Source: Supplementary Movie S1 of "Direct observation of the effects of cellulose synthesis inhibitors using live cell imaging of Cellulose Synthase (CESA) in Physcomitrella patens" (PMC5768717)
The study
The authors tag cellulose synthase (CESA) proteins, which work in complexes in the plasma membrane, with a green fluorescent protein in the moss Physcomitrella patens. They image them in the tip-growing protonemal filaments and test the cellulose synthesis inhibitors DCB and isoxaben.

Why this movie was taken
It is part of the basic description of the tagged protein, and no inhibitor is mentioned for it. A protonemal cell from a ppcesa5 knockout line expresses mEGFP-PpCESA5 from the maize Ubiquitin promoter. The single greyscale panel shows mEGFP fluorescence (brighter means more signal), taken by variable angle epifluorescence microscopy, which favours signal at or near the cell surface. Frames are 2 s apart for 10 min; the printed clock runs from 00:00 to 10:00 (min:s). Scale bar 5 µm.

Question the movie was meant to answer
Can mEGFP-PpCESA5 be seen at the surface of a protonemal cell, how is its signal distributed, and how does it behave over time?

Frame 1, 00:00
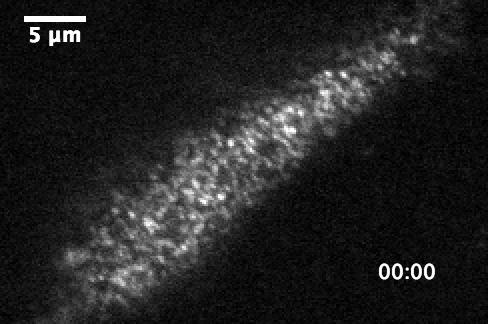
The plasma membrane of this moss protonemal cell is already densely populated with mEGFP-PpCESA5, which appears as closely packed puncta over the exposed surface rather than as an even film. CESA proteins are the catalytic subunits of cellulose synthase complexes. In land plants generally, these assemble in the Golgi, travel to the plasma membrane in vesicles, and polymerise cytosolic UDP-glucose into glucan chains that are extruded into the wall as microfibrils. The push of the growing, wall-anchored microfibril is thought to drive each complex through the membrane, often along cortical microtubules.

The native ppcesa5 gene is knocked out here, so all CESA5 in this cell is tagged, though other CESAs may share its complexes and the Ubiquitin promoter need not give native levels. The puncta vary in brightness, and in places they line up in short rows roughly across the filament axis, which could reflect shared tracks or simply crowding. Signal fades toward the flanks, probably because the cylindrical cell curves out of the illuminated layer.

Each punctum is probably one or more complexes, but some could be Golgi bodies or vesicles just beneath the membrane. A still cannot separate these; slow, straight movement in later frames would favour active synthases.

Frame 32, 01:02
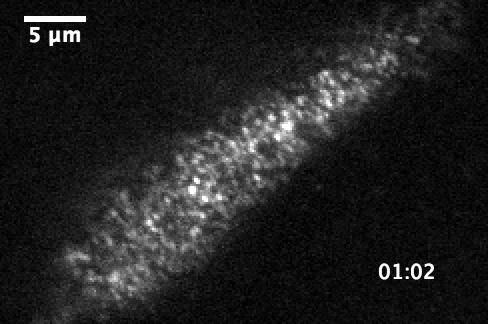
The cell keeps its membrane densely stocked with mEGFP-PpCESA5 over this minute, and many of the puncta are already on the move. Among those that can be followed for 40 s or more, the typical speed is about 0.2 µm per minute, about half keep a nearly straight course, and neighbours head both ways along the filament. In flowering plants, active complexes move at about 0.16-0.4 µm per minute (PMC5678151, PMC6161165), so this slow glide fits synthases pushed along by the cellulose they make. Crossing and crowding, along with changes in brightness, make many dim puncta impossible to match by eye after a minute.

Other signal behaves differently. A very bright body on the narrower side of mid-cell changes shape every few seconds from about 00:06 to 00:46, too fast for synthesis-driven travel, so it is probably a Golgi body or vesicles just beneath the membrane. One spot in the mid-cell cluster brightens to become one of the brightest, yet holds its place. A few sparse patches also persist, suggesting local differences in CESA density or membrane depth.

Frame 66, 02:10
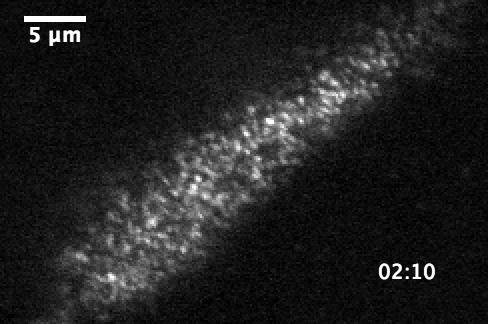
The cell keeps its surface stocked with gliding mEGFP-PpCESA5 puncta, but its brightest ones show very different lifetimes. A very bright spot on the narrower side of mid-cell loses its prominence within about 12 s, leaving dimmer puncta in its place. A complex moving at flowering plant speeds would cover less than 0.1 µm in that time, so slow synthesis-driven travel cannot explain the loss. More likely a Golgi body or vesicle left the illuminated layer, or overlapping puncta separated.

In the other bright cluster, an adjacent pair stays recognisable for more than a minute and dims only toward 02:10. The brighter member shifts about 0.2 µm in 68 s, no less than a slow synthase would, so it need not be paused.

One sparse patch persists in mid-cell, while another, farther along the wider part, partly fills with puncta after about 01:36. Across the cell, puncta again travel at about 0.2 µm per minute in both directions along the filament; one near the narrow end moves 0.22 µm toward the wider end in 64 s. Short rows across the axis recur, but most steady travel runs lengthwise or obliquely, so the rows need not be the tracks.

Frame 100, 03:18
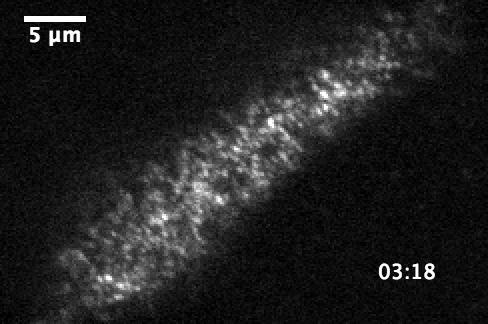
The cell now holds part of its mEGFP-PpCESA5 in arrangements that outlast the flicker of some bright spots, while many puncta keep gliding. Beside the mid-cell sparse patch, puncta align into a short row, about 1-2 µm long and oblique to transverse across the axis, clear by 02:44 and still recognisable at 03:18. A second, fainter row appears near 02:56 toward the wider part. Rows lasting tens of seconds argue against chance crowding alone. They could be complexes sharing a track, such as a cortical microtubule or existing microfibrils, or an elongated compartment beneath the membrane.

Elsewhere, single puncta travel steadily at about 0.2 µm per minute, some toward each end of the filament; one near the wider end covers about 0.27 µm in 64 s. That speed and opposed traffic fit active synthases. The bright punctum next to the first row moves less than 0.2 µm over 68 s, which could be slow synthesis or a pause. Farther along the wider part, a new punctum appears by 02:44 about 1 µm from a bright one and stays near it, too fast an arrival over that distance for synthesis-driven travel, so delivery or local clustering is likelier.

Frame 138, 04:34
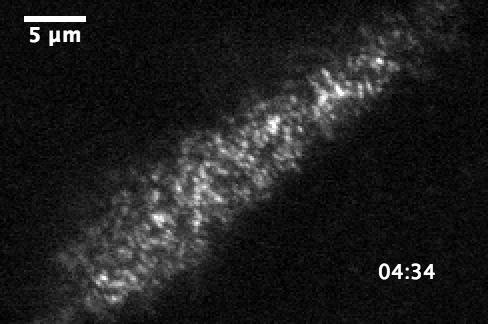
The cell keeps reorganising its mEGFP-PpCESA5, and the oblique mid-cell row proves temporary. It stays recognisable until about 03:56, then breaks up, and by 04:34 puncta have partly filled the sparse patch beside it. That sparse patch is therefore unlikely to mark a fixed obstacle or wall feature. Since many complexes are gliding at about 0.2 µm per minute, in both directions, such a row would scatter within a minute or two even if its track stayed put.

Faster events are superimposed. In mid-cell, a bright, shape-changing cluster about 1 µm across flares up within a few seconds near 04:04 and fades by about 04:34. Synthesis cannot move complexes that quickly, so a Golgi body or group of vesicles probably came close to the membrane and left.

The bright punctum beside the old row broadens into a cluster by 03:56, and its centre shifts about 0.25 µm in 76 s, as a slow synthase would; newly delivered or neighbouring CESA probably joined it. Farther along the wider part, a streak about 2 µm long and a longer line meet at an angle, from about 03:44 to 04:34. Differently oriented tracks could produce this, but crowding could mimic it.

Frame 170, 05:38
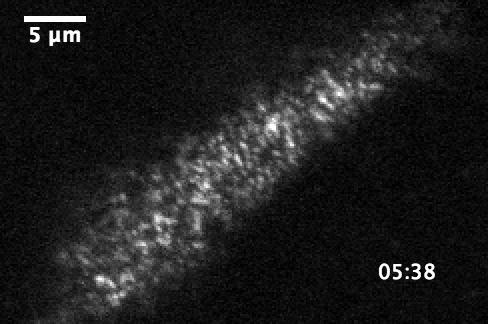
The cell keeps mEGFP-PpCESA5 at high density across the exposed surface, but more of it now sits in short lines transverse or oblique to the filament. In the narrower part, puncta tighten into a nearly transverse streak about 2.5 µm long, clearest from 05:06 to 05:16, then loosen into shorter, roughly parallel pieces by 05:38. Similar short rows appear near mid-cell by 05:28. Parallel alignment at several places favours shared organisation over chance crowding. In tip-growing moss cells, many microtubules run lengthwise, so these rows need not mark microtubules; existing microfibrils could also order complexes.

Single puncta meanwhile glide at about 0.2 µm per minute, more often lengthwise than across, and about equally toward the two ends. So the rows and the paths of the complexes do not simply coincide, and a row may be puncta that happen to pass side by side.

In the wider part, the streak of the angled pair fades while the end of the longer line condenses into a rod about 2 µm long, holding from 05:16 to 05:38. It could be aligned complexes or an elongated Golgi body. The brightest cluster, beside mid-cell, shifts only about 0.15 µm in 64 s, so slow synthesis and pausing both remain possible.

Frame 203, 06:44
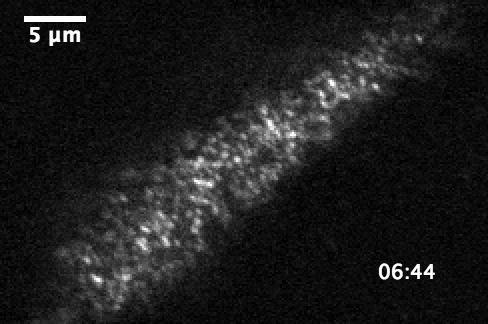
The cell keeps shaping its mEGFP-PpCESA5 into short rows without emptying the surface. The long-lived bright cluster beside mid-cell draws out into a rod about 2 µm long, oblique to the filament axis, by 06:12, and it is still recognisable at 06:44. Its centre shifts only about 0.25 µm, so puncta probably lined up or joined in place; an elongated Golgi body just beneath the membrane remains possible.

In the narrower part, the parallel rows hold until about 06:00. Two then link into a hooked, almost ring-like pattern, while the one nearest the flank fades by 06:44. A hook is hard to explain by complexes all following straight, parallel tracks, so rearrangement among crowded puncta or CESA compartments probably contributes.

In the wider part, a rod near the flank breaks up into separate puncta. That slightly favours a line of distinct CESA structures over one Golgi body.

Beneath this changing pattern, steady travel continues at about 0.2 µm per minute toward both ends; on the flank of mid-cell, one punctum moves straight toward the narrow end by 0.27 µm in 64 s. Neighbours passing one another at such speeds would be enough to build and dissolve short rows within a minute or so.

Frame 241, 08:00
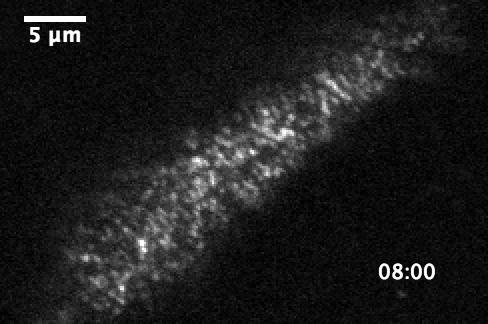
The cell turns the hooked pattern in its narrower part into straighter lines. By about 07:10 two short rows of mEGFP-PpCESA5 meet at an angle there, and by 08:00 one is a nearly transverse streak about 2.5 µm long. The hook I called hard to reconcile with straight tracks may therefore have been two differently oriented rows overlapping. Persistence for about 50 s makes chance crowding less likely, though whether microtubules, microfibrils or CESA compartments set these directions remains unknown.

The oblique rod beside mid-cell breaks into puncta by about 07:22, so that alignment lasted roughly a minute. Its break-up suits loosely aligned complexes or vesicles better than one intact Golgi body. A sparse patch is clear next to it by 07:10, and puncta glide beside it, one on the flank by about 0.36 µm in 76 s.

In the wider part, two bright puncta stay within roughly 0.1 µm for 76 s while their dimmer neighbours reshuffle; one then fades. With most puncta moving at about 0.2 µm per minute, these two stand out as probably paused complexes or tethered compartments, and the cell therefore holds both mobile and immobile CESA.

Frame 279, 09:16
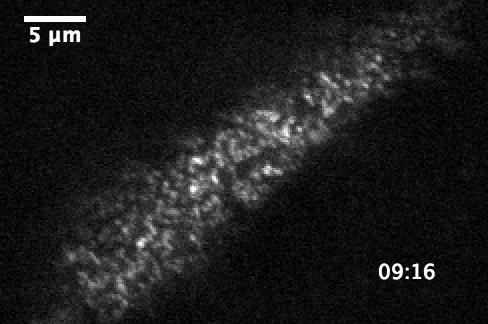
The cell keeps its surface stocked with mEGFP-PpCESA5 while its alignments turn over again. In the narrower part, the transverse streak gains roughly parallel neighbours by 08:12-08:38, then shortens and breaks up toward 09:16. Near mid-cell, several oblique lines are clearest around 08:26-08:38, then become a more net-like pattern. Local order thus forms and dissolves within about a minute, as expected if complexes gliding at about 0.2 µm per minute pass and leave one another.

A bright pair beside mid-cell, near the flank, resolves by 08:12. Over the next 64 s its members shift about 0.1 and 0.2 µm, at or just below the speed typical of this cell, so slow synthesis is as likely as pausing or tethering. Elsewhere, single puncta cover about 0.3-0.4 µm in 76 s, some toward each end of the filament.

Next to this pair, a sparse patch already present at 08:00 is about 3-4 µm long by 08:26 and persists, even as the puncta bordering it rearrange. CESA may be locally depleted there, or the membrane may lie farther from the illuminated layer.

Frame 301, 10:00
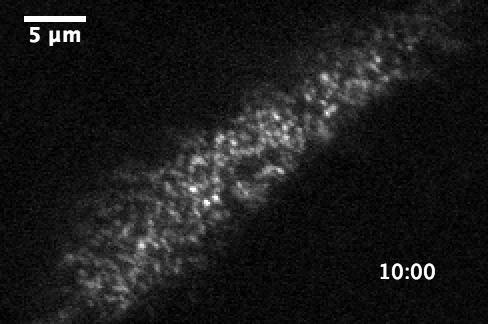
The cell ends the ten minutes with its surface still densely stocked with mEGFP-PpCESA5, and new bright puncta appear within seconds beside mid-cell, across from the sparse patch. One comes up within about 4 s, just before 09:38, and stays within about 0.2 µm; a second appears roughly 0.8 µm away between 09:52 and 10:00. That is too quick for synthesis-driven travel, so delivery, local clustering or a CESA compartment reaching the illuminated layer is likelier. Their older bright neighbour moves less than about 0.05 µm in 40 s, suggesting a paused complex or tethered compartment.

It is an exception. Most puncta still glide at about 0.2 µm per minute, and one member of the bright pair on the flank side of the sparse patch moves nearly 0.2 µm toward the narrow end in 40 s as the pair reshapes into a curved rod. In the narrower part, a short rod gives way to separate puncta.

Over the movie, CESA5 near the surface is punctate and dense, and much of it travels slowly and steadily both ways along the filament, as active synthases would. The mean signal falls by about a quarter, probably through bleaching, while the number of puncta stays nearly the same.

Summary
In land plants, CESA complexes are thought to be delivered from the Golgi to the plasma membrane, where laying down cellulose microfibrils drives them forward. In this moss cell, mEGFP-PpCESA5 stayed densely punctate near the surface from 00:00 to 10:00 (about one resolvable punctum per µm²), and many puncta glided slowly and steadily. Those followed for at least a minute moved at a median of about 0.17 µm per minute, and about 0.21 for the straightest half, toward both ends of the filament with a modest lengthwise bias. Some travelled 1.2-1.7 µm in four to seven minutes, while a minority barely moved. Faster events were superimposed: a bright spot was lost within about 12 s (before 02:10), a mid-cell cluster flared and faded (about 04:04-04:34), and bright puncta appeared within seconds (09:38-10:00). Puncta also formed short transverse or oblique rows lasting tens of seconds to about a minute (02:44-03:56, 05:06-05:38, 08:00). A sparse patch near mid-cell, clear by 07:10, lengthened by 08:26 and persisted. The gliders are probably active synthases; the rapid events more likely reflect delivery, removal or Golgi bodies and vesicles near the membrane.

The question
The movie answers this largely. It shows mEGFP-PpCESA5 at or very near the surface of the protonemal cell, as dense puncta of uneven brightness in every frame (00:00 to 10:00). It also shows directed movement: displacement grows almost in proportion to time, from about 0.09 µm after 20 s to 0.21 µm after 60 s and 0.38 µm after 120 s, and neighbours move in opposite directions, so whole-cell drift cannot explain it. The speed lies within or near the range for active complexes in grass and Arabidopsis (about 0.16-0.4 µm per minute; PMC5678151, PMC6161165). Moss organelles make far quicker, less persistent steps (29-75 nm per second; PMC3476433), so most gliders are probably membrane complexes. In the study's other movies, an untreated CESA5 cell gives the same speed, whereas in a cell treated with the cellulose synthesis inhibitor DCB puncta creep at about 0.03 µm per minute. This movie alone does not show that synthesis drives the motion, and individual bright bodies could still be Golgi or vesicles.

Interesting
1. Rows recur across the filament axis, notably in the narrower part (05:38, 08:00), although straight travel is more often lengthwise than transverse. The rows may be side-by-side passing, ordering by existing microfibrils, or a subset of microtubules. I am fairly sure of the rows and the travel, unsure of the cause. Co-imaging tubulin, depolymerising microtubules with oryzalin, and randomising puncta positions computationally would test this.

2. The sparse patch (07:10-10:00), bordered by a curved rod at 10:00, could be local CESA depletion, or membrane lying farther from the illuminated layer. Confidence in the patch is high, in depletion low. A membrane dye alongside CESA5 would distinguish them.

3. Gliding, stationary and flashing puncta coexist, suggesting active complexes, paused complexes or tethered compartments, and mobile compartments below the membrane. Confidence in the gliders is high, in the identity of the others moderate. Golgi and exocyst markers, actin disruption and photobleaching recovery would help, as would native-promoter expression, since Ubiquitin-driven levels may crowd the surface.

